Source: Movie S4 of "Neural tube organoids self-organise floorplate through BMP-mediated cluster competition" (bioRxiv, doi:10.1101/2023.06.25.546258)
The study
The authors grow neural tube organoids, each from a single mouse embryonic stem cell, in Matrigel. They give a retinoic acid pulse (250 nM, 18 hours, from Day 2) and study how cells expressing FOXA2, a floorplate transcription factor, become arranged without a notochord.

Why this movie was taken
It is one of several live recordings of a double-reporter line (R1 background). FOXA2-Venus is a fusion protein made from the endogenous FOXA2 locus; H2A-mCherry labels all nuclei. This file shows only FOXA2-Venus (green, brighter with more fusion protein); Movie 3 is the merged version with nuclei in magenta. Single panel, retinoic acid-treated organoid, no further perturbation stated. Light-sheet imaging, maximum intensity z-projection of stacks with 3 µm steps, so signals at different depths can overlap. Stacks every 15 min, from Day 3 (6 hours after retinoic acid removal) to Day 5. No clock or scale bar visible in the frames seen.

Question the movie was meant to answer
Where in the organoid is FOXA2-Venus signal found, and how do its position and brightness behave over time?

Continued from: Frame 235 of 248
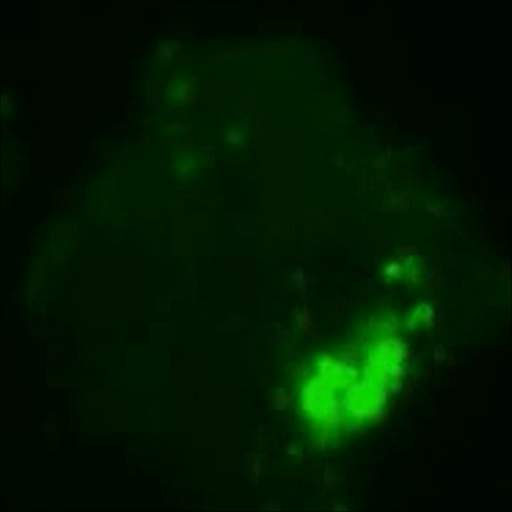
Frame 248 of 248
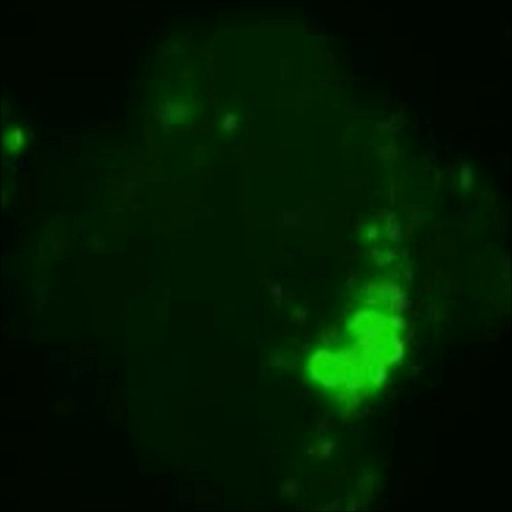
FOXA2-high cells end the recording in one cohesive domain, still exchanging positions inside it. Over about 2.5 hours, the cleft between the two lobes first deepens, then the inner lobe gives way within 15 minutes to two rounded nuclei, which rejoin the rest within about half an hour to form a single bent mass. The surrounding tissue makes no sudden shift at that moment, so local nuclear movement or a division is likelier than tilt of the whole organoid.

The body that emerged late from the mass moves up beside the two expelled earlier, and for some time three separate bodies lie there before the newcomer dims among them. A tapering extension of the mass points toward the group without clearly reaching it. This fits continued shedding, though overlap in depth can't be excluded. The bodies stay dim and outside the mass, as shed remnants would.

The former crescent and arc leave only faint spots. Across the movie, scattered FOXA2 expression thus resolved through local clustering and then loss of the rival territories' signal, rather than their visible migration into one mass. That fits competition between FOXA2 clusters, though inhibitory signalling isn't shown here.

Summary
Neural progenitors exposed uniformly to retinoic acid switch on FOXA2 broadly, then restrict it without a notochord. Every fifth frame repeats the one before, so the 248 frames hold 198 stacks, or about 49 hours, matching the stated Day 3 to Day 5. At 0 h FOXA2 is weak and patchy. By 6 h some cells accumulate much more while others stay low, probably through Sonic hedgehog feedback, as in the embryo's floorplate (PMC10266736). By about 16 h, high cells form three territories: the crescent, the upper arc and the brightest mass. Their cells gather, scatter and regroup, as expected if adhesion competes with nuclear and tissue movement. Weak FOXA2 elsewhere falls steadily from about 10 to 30 h. The arc and mass touch only through dim cells, at about 11–16 h and again at 26–27 h. The arc fades from about 20 h and the crescent from about 22 h, both nearly gone by 37 h, while the mass persists as one cohesive domain. Signal loss in rivals, rather than visible migration into the winner, completes the pattern. FOXA2 loss is the likeliest cause, because nuclei remain in the fading regions and the mass does not fade with them; inhibitory signalling is a guess.

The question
FOXA2-Venus begins dim and widespread (frame 1), becomes bright in scattered cells (frame 33), gathers into separate clusters on opposite flanks (frames 80 and 113), becomes unequal between them (frame 150) and ends mainly in one bright domain on one flank, with faint spots elsewhere (frame 248). Local regrouping comes first, then selective fading overlaps with it. The authors use this recording as an example of cluster extinction, which fits; in their sorting example (Movie 6), FOXA2-high cells instead collect on one side. The movie answers the descriptive question clearly for one organoid, but only partly explains how. Near-saturation hides the winner's true FOXA2 level, projection confuses depth with contact, and even the crowded nuclear channel (Movie 3) doesn't separate individual movement, division and death. It doesn't show how often this outcome occurs.

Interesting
Size does not foretell the winner. The mass is the brightest, most compact group at frame 80 (16 h), but the crescent then catches up: at 18–22 h it covers more area and its summed FOXA2-Venus matches or exceeds the mass's, yet it is nearly lost within 15 hours. Compactness or peak FOXA2 per cell may matter more than cell number. Confidence is low to moderate, from one saturated recording; measure cluster volume and unsaturated FOXA2 in many organoids, then ablate the leading cluster and see whether a rival recovers.

Dim cells touch bright clusters for hours without brightening (frames 113–135). Contact may not suffice to induce FOXA2, or these cells may be refractory to Sonic hedgehog. Confidence is moderate for the dimness, low for true contact; track cells in 3D with a membrane marker and a GLI-activity reporter, and add a Smoothened agonist.

Bright bodies emerge from the winning domain's rim and remain outside it (frames 158–248), while its nuclei repeatedly open into a ring (clearest at frames 156–171 and 219). The domain may be a small epithelial rosette that expels dying or mismatched cells as it refines. Confidence is moderate for release and for the ring, low for death and for a lumen; use an apical marker and a live caspase reporter, then block apoptosis and measure domain size and shedding.

